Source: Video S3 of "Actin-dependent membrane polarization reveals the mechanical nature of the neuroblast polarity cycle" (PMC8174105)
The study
The authors image the plasma membrane of asymmetrically dividing neuroblasts (neural stem cells) and the cells around them in brain explants from third-instar Drosophila larvae, and ask how the membrane behaves during the division cycle.

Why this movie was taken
It follows an untreated neuroblast through division at higher time resolution than the super-resolution series. GFP-PH (green), the PLCδ PH domain that binds the membrane lipid PI(4,5)P2, is driven by worniu-GAL4 in the neuroblast lineage, so the neuroblast and its smaller progeny are outlined. RFP-H2A (magenta), a histone expressed from its native promoter, marks chromatin and shows the cell-cycle stage. Left: maximum intensity projection of GFP-PH over the front hemisphere. Right: a medial section with both signals. Spinning-disk confocal, 0.5 µm optical sections, one volume every 20 s. The clock (min:s) is relative to anaphase onset and runs from -21:00 to 12:20. Scale bar 5 µm.

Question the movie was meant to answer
Do features of the neuroblast membrane, and its contacts with progeny cells, change position or shape during the division cycle, and if so when and in which direction?

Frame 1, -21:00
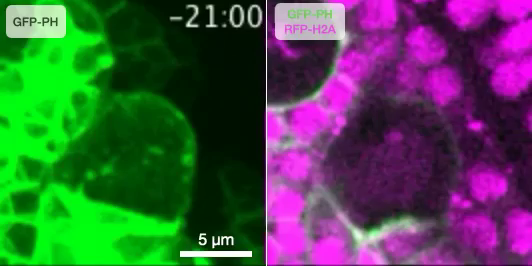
The central cell is a neuroblast, a neural stem cell about 10 µm across, resting against a cluster of its smaller progeny. In other work, such cells in mitosis are known to gather the Par complex, including aPKC, at the apical pole and fate determinants such as Miranda and Prospero at the basal pole. Actomyosin and the spindle then make an unequal cut: the large apical cell remains a stem cell, while the small basal cell becomes a ganglion mother cell, usually born next to earlier daughters. This movie asks whether the membrane itself, its local features and its contacts with progeny, is also reorganised along that axis.

The neuroblast has not entered overt mitosis: RFP-H2A is faint and spread through a broad nucleus, with one denser spot that is probably heterochromatin, and no separate condensed chromosomes. GFP-PH traces a thin membrane carrying scattered bright patches, probably folds or small protrusions where membrane is stacked, though PI(4,5)P2 enrichment or vesicles just beneath the surface could look similar. The patches form no obvious polar cap. Progeny press against the lower side, flattening it and probably marking the basal pole; their contact is brightest because membranes of several labelled cells overlap there.

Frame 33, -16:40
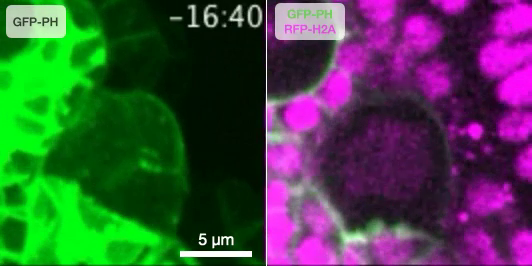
The neuroblast is still in interphase or very early prophase, and its membrane is being remodelled locally without any polar direction. RFP-H2A stays diffuse across a broad nucleus; the denser spot is no longer visible, most likely because it left the section, so its loss does not indicate a cell-cycle step.

The GFP-PH patches are few-minute structures. Those on the progeny-facing flank fade after about -18:20, while a small mid-surface group persists and becomes short streaks. A bright patch at the free edge does not simply fade: between -18:20 and -17:20 it appears to travel about 1 µm inward, roughly along the cell's equator, and then merges with the mid-surface group. The rest barely move, and there is no net flow toward either pole. This fits folds or protrusions carried and realigned by local actin turnover; in other work, interphase neuroblasts show unoriented actin pulses that often run along the equator, across the polarity axis (PMC8641948).

At the presumed basal contact, the fairly smooth interface becomes scalloped, with small bumps rising into the neuroblast. Neuroblast folds or progeny protrusions could produce these; both are labelled, so GFP-PH cannot assign ownership.

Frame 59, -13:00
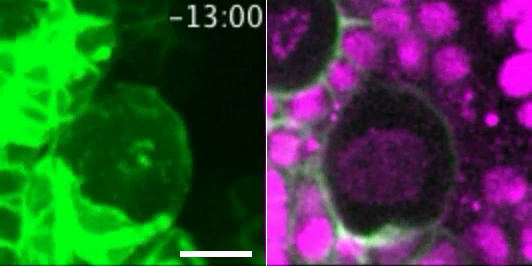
The neuroblast is probably entering prophase and starting to round up, as mitotic cells do when cortical actomyosin tension and internal pressure rise. Its tapered outline becomes more circular, and in the surface view the straight progeny border becomes a concave cup around it, though slight rotation could contribute. RFP-H2A stays diffuse but is slightly grainier and sharper-edged, without distinct chromosomes. The neighbouring neuroblast shows condensed chromatin strands over the same minutes, so the marker would reveal condensation here.

The membrane patches are still turning over: small spots and streaks multiply across the surface and free edge around -15:20 to -14:20, then thin out, leaving a compact, curled mid-surface cluster by -13:00. Local folding and unfolding, perhaps with some coalescence, fits better than polar flow, because the cluster barely moves.

At the presumed basal contact, separate scallops merge into a smoother bright band with one broad bump, so those bumps were transient. Rising neuroblast tension could flatten them, but adhesion or progeny movement could too.

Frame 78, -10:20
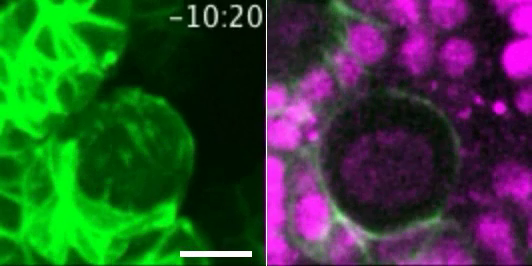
The neuroblast continues to round up, and its membrane folds begin to move toward the presumed apical pole. From about -12:20 GFP-PH spots on the exposed surface multiply and lengthen; from about -11:20 they also travel. The brightest mid-surface streak goes from 5.4 µm below the apical edge at -12:20 to 3.8 µm at -10:20, while the edge itself hardly shifts. By -10:20 several long streaks point toward that pole, the apical edge has brightened, and the surface nearer the progeny is smoother. Sustained cortical actomyosin flow is the likely driver: in other work, apically directed actin movement begins about 2 min before nuclear envelope breakdown (PMC8641948). Actin is unlabelled here.

The progeny contact moves the same way. Its rim climbs apically by about 1 µm on both flanks of the neuroblast, so the moving surface probably pulls its neighbours with it, although rounding could help. The broad bump shrinks and the interface becomes a smooth outward curve, with fine spikes still projecting from the rim, ownership unclear.

RFP-H2A remains diffuse, if grainier, in a rounder nucleus, so directed movement starts before obvious chromosome condensation. The neighbouring neuroblast's condensed chromatin fades from the section, probably as that cell proceeds through its own mitosis.

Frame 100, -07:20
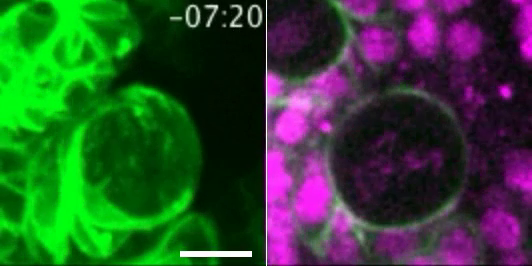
The neuroblast moves into visible mitosis as its membrane folds are carried to the presumed apical pole. RFP-H2A loses its smooth, round territory at about -09:20 to -09:00 and resolves into separate strands by -08:20. The chromosomes are therefore condensing, and the cell is probably nearing or passing nuclear envelope breakdown, though the envelope itself is unlabelled.

Over the same minutes, GFP-PH streaks keep travelling apically, fastest near -10:00 at about 1.3 µm/min, and are drawn out along the polar axis. The brightest one reaches about 2 µm from the apical edge by -07:20, roughly 3.4 µm from where it started. The apical surface becomes about 60% brighter while the middle of the cell is left with faint, fine streaks. Apically directed actomyosin flow fits this better than local folding alone.

The rim of the progeny contact finishes a climb of about 3 µm up both flanks, turning the contact into a deep, smooth cup with a few spikes. Because the folds and both sides of the rim rise together while the poles stay put, simple rolling of the cell is unlikely. The neuroblast cortex is probably deforming its neighbours, with mitotic rounding contributing. The neighbouring neuroblast now shows a compact nucleus that enlarges, as if it has just finished its own mitosis.

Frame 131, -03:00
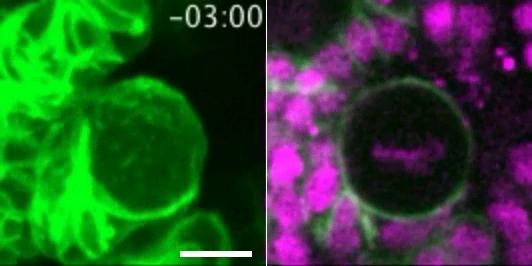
The neuroblast moves through prometaphase to metaphase, while its apical membrane cap stops accumulating and holds. Chromosome pieces gather into a partial plate by -06:00, and a continuous, tilted plate spans the cell centre by -04:20. It then swings until, by -03:00, it lies roughly across the line from apical cap to progeny. The unlabelled spindle is therefore probably rocking into alignment with the polarity axis, as cortical Pins, Mud and dynein are known to do in other work, although a shifting section through the plate could add to the apparent rotation.

Apical movement of the GFP-PH folds slows to about 0.3 µm/min after -07:20 and is nearly undetectable after about -05:20. The long streaks break up into shorter ones crowded near the apical edge, but the cap loses only about a tenth of its brightness and the mid-surface stays nearly smooth. The membrane is thus retained apically. In other work, the aPKC cap also looks static at this stage while actin beneath it keeps flowing (PMC8641948), so a still membrane need not mean a still cortex.

The progeny rim likewise stays high on the flanks. Its spikes largely disappear by -03:40, leaving a smooth, close-fitting cup.

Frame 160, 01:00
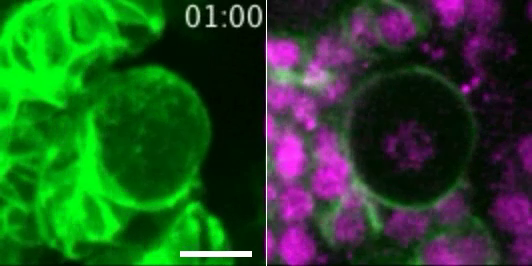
The neuroblast holds metaphase, then begins separating its chromosomes, while its membrane stays in the apical-fold arrangement. The RFP-H2A plate tilts again by -02:20, then settles back across the polarity axis by -00:20, so alignment at -03:00 was not yet final. This probably reflects continued spindle rocking, with some section change.

At 00:20 the plate thickens, and by 01:00 it becomes an open, ring-like figure. With the clock marking anaphase onset, this fits sister sets starting to part with trailing arms still bridging them, as cohesin is cleaved; a chromosome rosette seen obliquely could look similar.

GFP-PH folds persist near the apical edge as short streaks and patches, with only sparse spots mid-surface and no net movement toward either pole. The cell remains round, without a furrow or clear elongation, so the membrane has not yet visibly responded to anaphase. The progeny cup also keeps its place, but small spikes return on one side of its rim at about -01:20 to -01:00, while the chromosomes are still in metaphase, and a nub appears on the opposite rim by 00:40; ownership is unclear.

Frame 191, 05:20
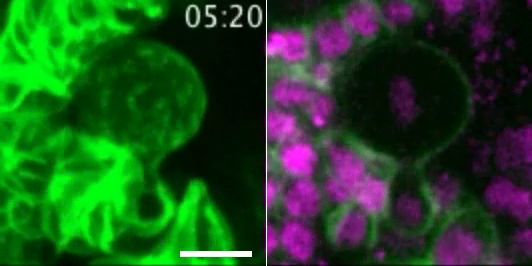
The neuroblast completes anaphase and most of furrow ingression, and its apical membrane reverses direction and streams basally. GFP-PH folds start moving at about 01:20 to 01:40, as the RFP-H2A sets part with trailing arms, and run basally at about 1.3 µm/min from 02:00 to 03:20 before slowing. The apical cap dims as the middle of the cell brightens, and by 04:00 folds dot the larger cell almost to the furrow while the bud looks smooth. Individual streaks can be followed, so this is movement of existing membrane, although new folding may add to it. In other work, cortical actin reverses in the same way shortly after anaphase onset (PMC8641948), and myosin leaves the apical cortex about a minute before the basal one, letting the apical side expand (PMC5680339). Whether the folds supply membrane for that expansion cannot be seen here.

The cell is elongated by 02:20, pear-shaped by 03:00, and joined to its bud by only a narrow neck at 05:20. The furrow, probably a RhoA-driven actomyosin ring, is displaced basally.

The progeny rim also slides back basally on both flanks, by roughly 2 to 3 µm relative to the apical edge. Flank progeny fill the indentation beneath the neuroblast, and the cup narrows around the nascent ganglion mother cell. Abscission is not visible.

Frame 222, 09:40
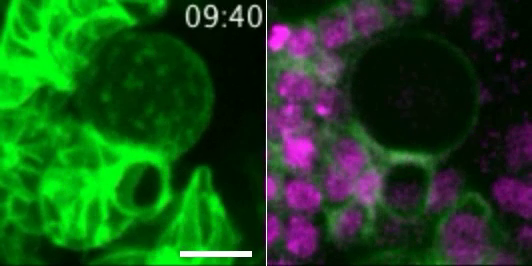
The neuroblast and its newborn ganglion mother cell (GMC) finish constricting, then re-form a broad contact. The neck shortens to a small bright spot by 06:00. From 06:40 to 08:00 the GMC changes from a teardrop to a broad-topped cell and is drawn up toward the neuroblast; around 07:20 to 08:00 the two cells show separate facing membranes with a thin gap on the exposed side of the neck. The gap then closes, and by 09:00 they meet along a broad, fairly flat, bright GFP-PH band. Loss of furrow tension and growing adhesion, probably via E-cadherin, would favour this spreading. The brightness fits two apposed membranes, and perhaps small protrusions: in other work, actin-rich protrusions form between the daughters at the cleavage site (PMC10331462). Abscission remains unresolved.

The neuroblast rounds up again. Its folds keep drifting basally, but only at about 0.4 µm/min, until about 08:00, and then stop as short, scattered puncta without a polar cap.

Neuroblast RFP-H2A loosens from a compact mass into a broad, grainy territory and nearly vanishes, while the GMC keeps a smaller, clearer nucleus. Faster decondensation and nuclear expansion would dilute the histone, though the nucleus may also be leaving the section; older progeny nuclei dim much less, so bleaching alone does not explain it.

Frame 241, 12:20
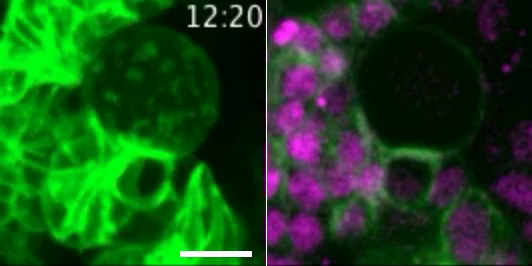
The neuroblast and its GMC settle into an early-interphase arrangement, with their shared contact maturing and the membrane folds unpolarised. The contact tightens from a slightly arched band into a thinner, straighter one, and the GMC's upper corners sharpen as it widens against the neuroblast. Spreading adhesion with little residual furrow tension would fit, though neighbouring progeny could also be squeezing the GMC.

The neuroblast stays round while its GFP-PH puncta keep changing shape. Short streaks near the free edge at 11:40 give way by 12:20 to scattered, blunter patches, without consistent movement toward either pole. This resembles the starting state, so local folding probably persists when polarised flow is absent. Across the cycle, folds gathered apically from late prophase, stayed there through metaphase and spread basally in anaphase.

Neuroblast RFP-H2A remains a faint, broad speckle throughout, which favours dilution in an enlarged nucleus over the nucleus leaving the section. The GMC nucleus stays compact. Abscission remains unresolved.

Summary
The neuroblast couples a there-and-back movement of its membrane to an unequal division. From -21:00 to about -13:00, in interphase or early prophase, its GFP-PH patches, probably folds or short protrusions, form, fade and occasionally shift sideways, without polarity. From about -11:20, before obvious chromosome condensation (about -09:00), folds stretch and travel to the presumed apical pole at up to about 1.3 µm/min, as the cell rounds. The rim of the progeny contact climbs about 3 µm up both flanks, and its scalloped border smooths into a cup. Movement nearly stops by about -05:20, and the apical cap holds while chromosomes form a plate that rocks before aligning. At 01:20 to 01:40 the membrane reverses and runs basally, again at about 1.3 µm/min, as the cell elongates and the furrow forms; the progeny rim slides back too. The basal bud becomes the GMC, confirming the polarity assumed earlier. Its neck closes to a small spot at 06:00, then becomes a broad contact by 09:00. Folds stop moving at about 08:00, and by 12:20 scattered patches resemble the starting state. Actomyosin, the likely driver, is unlabelled here.

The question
Yes, for this one division. Membrane features change position and shape in a cell-cycle order: no net polar movement until about -12:00, apical from about -11:20 to -05:20, stationary through metaphase, basal from about 01:20 to 08:00, then none. One streak could be followed for about 3.4 µm toward the apical pole. Progeny contacts follow the same timetable: scalloped and low before mitosis, rising apically on both flanks from about -14:00 to -08:00, held through metaphase, sliding basally and narrowing around the bud after anaphase, then broad and flat by 12:20. Matching movement of folds and both flanks argues against simple rolling of the cell. Whether the neuroblast pulls its progeny, or rounding and the progeny themselves contribute, is not settled.

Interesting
1. The progeny rim rises and falls roughly with the neuroblast's folds. The neuroblast cortex may be strong enough to drag attached neighbours, so polarisation would be a mechanical event for the whole lineage. I am confident of the movement, less of its cause, because rounding happens at the same time. Labelling neuroblast and progeny separately, and blocking actin in the neuroblast alone, would test it.

2. The new GMC contact spreads after the neck closes (06:00–09:00), closing a thin gap between the daughters. Adhesion could be replacing furrow tension, perhaps keeping the lineage together. The reshaping is clear; its cause is not. Imaging E-cadherin and myosin, and reducing E-cadherin or branched actin in the lineage, would test this.

3. Progeny-border spikes mostly disappear by -03:40, and some return by about -01:00, before anaphase. They may be neuroblast protrusions, progeny protrusions, or points where the rim is stretched by the moving surface. I am moderately sure of the timing, unsure of ownership. Separately coloured neuroblast and progeny membranes would distinguish these.

4. Neuroblast RFP-H2A becomes broad and faint by 12:20, while the GMC nucleus stays compact. Sister nuclei may expand at different rates, diluting the neuroblast's histone, perhaps because its larger cytoplasm supplies more nuclear import and envelope membrane. Bleaching is too small to explain it, but section depth may contribute. Whole-volume histone measurements with a nuclear-envelope marker, including divisions made equal in size, would test it.

